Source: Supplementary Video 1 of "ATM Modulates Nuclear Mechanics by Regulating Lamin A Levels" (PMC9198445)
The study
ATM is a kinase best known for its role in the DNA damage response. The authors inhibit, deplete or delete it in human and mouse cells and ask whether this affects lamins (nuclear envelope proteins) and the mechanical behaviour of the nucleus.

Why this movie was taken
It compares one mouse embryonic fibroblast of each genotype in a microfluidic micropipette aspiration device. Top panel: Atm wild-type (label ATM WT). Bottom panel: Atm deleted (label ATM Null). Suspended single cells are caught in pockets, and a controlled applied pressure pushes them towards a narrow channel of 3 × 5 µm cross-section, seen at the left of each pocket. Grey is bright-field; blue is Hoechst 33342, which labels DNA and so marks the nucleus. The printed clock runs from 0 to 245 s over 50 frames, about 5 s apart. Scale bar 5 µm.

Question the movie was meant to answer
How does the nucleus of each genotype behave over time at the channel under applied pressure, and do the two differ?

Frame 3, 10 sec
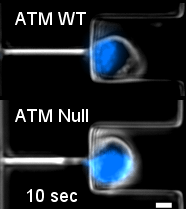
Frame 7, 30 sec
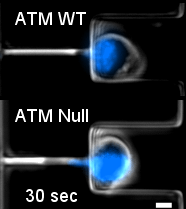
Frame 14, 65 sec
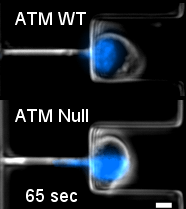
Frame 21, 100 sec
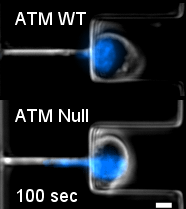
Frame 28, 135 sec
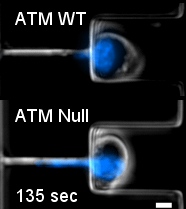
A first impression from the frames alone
The Atm-null nucleus creeps more than three times as far as the wild-type nucleus, without a jump. Seen: the null DNA tongue goes from about 2 µm at 10 s to 22–23 µm at 245 s. The wild-type tip reaches only 6–7 µm, and its body stays rounded. The difference is plain by 30 s and grows smoothly. Known: A-type lamins and chromatin resist such strain. Inference: the nucleus without ATM is more compliant. The large, smooth difference argues against a single rupture event. There is one cell per genotype, so cell-to-cell variation, softer cytoplasm or unequal pressure remain possible.

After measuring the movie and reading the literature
Nucleus lacking ATM squeezes further into narrow channel
In the one pair of cells filmed, the nucleus without ATM crept smoothly about 24 µm into a narrow channel against about 7 µm for the normal one, but the whole cell also entered faster, and the paper already reports the difference, about 1.5-fold on average.

The movie compares how far one Atm-null and one wild-type fibroblast nucleus are pushed into a 3 × 5 µm channel. What it cannot test comes first: it has no isolated nuclei, no lamin or ATM restoration and no local pressure reading. The one separating test possible, the position of the nuclear tip at equal cell entry, did not favour a nucleus-only cause.

The observation itself holds, in this one pair. The null DNA tongue grows from about 3 µm at 10 s to 12 µm at 60 s and 24 µm at 245 s; the wild-type tongue goes from 1.7 to 3.7 to 7 µm. The ratio is 3.1-3.8 from 60 s on, whatever the threshold or colour measure. Neither jumps: the largest 5 s step after 15 s is 1.3 µm in the null cell, at the start, and one pixel in the wild type.

The cells at 0 s are not those measured; pockets are empty at 5 s and refilled by 10 s, matching the flush in Methods.

The whole null cell also enters faster. Its front is 9 µm in at 10 s, a point the wild type reaches at about 60 s. Where the fronts are level, at about 9, 11, 14 and 15 µm, the DNA tips agree within about 0.7 µm. The wild-type front has several edges, but choosing the inner one would put the wild-type tip ahead. So this pair does not show a nucleus softer than its cell. Nor does it refute one: a stiff nucleus plugging the mouth would hold the cell back as well. Absence of a jump does not exclude slow leakage.

The source paper makes the claim with this video and Figure 4C,D. Over 117 null and 130 wild-type cells the null protrusions are longer, by eye about 9.7 against 6.7 µm at 60 s, near 1.5-fold. The filmed pair shows about twice that ratio: representative in direction, not size. The authors attribute the effect to less lamin A/C, and aspiration of lamin-knockout fibroblasts supports that mechanism. Here it stays inferred: I found no lamin restoration in the passages read, null nuclei are smaller on average and lamin B1 is raised.

The other two movies show migrating cancer cells and cannot test this.

One detail not seen in the paper is a dim DNA tip and DNA-poor gap at the front of the null tongue. A nucleolus would explain it, and one cell cannot decide.

Verdict: real, already in the paper, larger here than average, and its nuclear cause is not separable in this movie.

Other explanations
1. Softer whole cell or cortex, or more effective pressure on this null cell. For: cell front leads about 2.4-3.4-fold from the first frames, and at equal entry the nuclear tips match. Against as general cause: set pressures 1.0 and 0.2 psi, a difference over 247 cells, no speed difference in wide channels. Contributor in this pair about 60%; sole cause about 30%.
2. Smaller nucleus. For: null nuclei about 125 vs 150 µm² on average. Against: in this pair the null DNA area at 10 s is not smaller (about 104 vs 67 µm² at half maximum), though saturated and shown at unequal gain. About 10% here; possible contributor in the population.
3. Selection of a strong pair. Movie 3.1-3.6-fold vs population about 1.5-fold. About 85% for the excess size.
4. Envelope rupture. Against: no step. Not excluded: Hoechst does not report rupture, and slow leakage need not jump; rupture in migrating null MEFs rose without significance, p = 0.11. About 10%.
5. Threshold, clipping or scale artefact. Against: ratio 3.1-3.8 from 60 s over three thresholds and two colour measures. About 2%.
6. Chromatin change without lamins: untested here; about 10%.

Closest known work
Nearest: PMC9198445 (source; opened): same result, apparently the same cells in Fig 4C, population curve in 4D. Differs: 60 s only, smaller mean effect. Left as new: only that cell-front entry also differs and tips match at equal entry, in one pair, which is a caution rather than a finding.
PMC7175345 (opened, passages): aspiration of nuclei in intact MEFs; lamin A/C loss lowers nuclear viscosity about fourfold. Differs: lamin knockout, actin depolymerised, about 12 s.
PMC7797048 (opened, passages): KU-55933 blocks cisplatin-induced nuclear softening in AFM. Differs: acute treatment, damaged cells, chromatin mechanism.
PMC11883270 (opened, abstract passage only): nuclear blebs have about half the DNA density of the body; relevant only to the dim tip.
PMC11574006 (not opened, search abstract): chromatin deforms differently at the advancing and trailing ends in confined migration.
Davidson et al. 2019, the device paper, was not found.

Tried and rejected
Threshold choice, clipping and drift as causes of the difference: rejected. Clipping as cause of the DNA-poor gap: unlikely, also seen in G-R. Nuclear area or total DNA between panels: abandoned, saturation and unequal display. Channel width by bright-field half-width (4 vs 6 px): unusable, saturated; DNA tongue widths similar (7 vs 6 px). Frame 1 as baseline: rejected, different cells. WT front track of a check: replaced, locks on an inner edge after about 45 s. Null front track of a check: discarded, ran to the channel end; that of a check used instead.

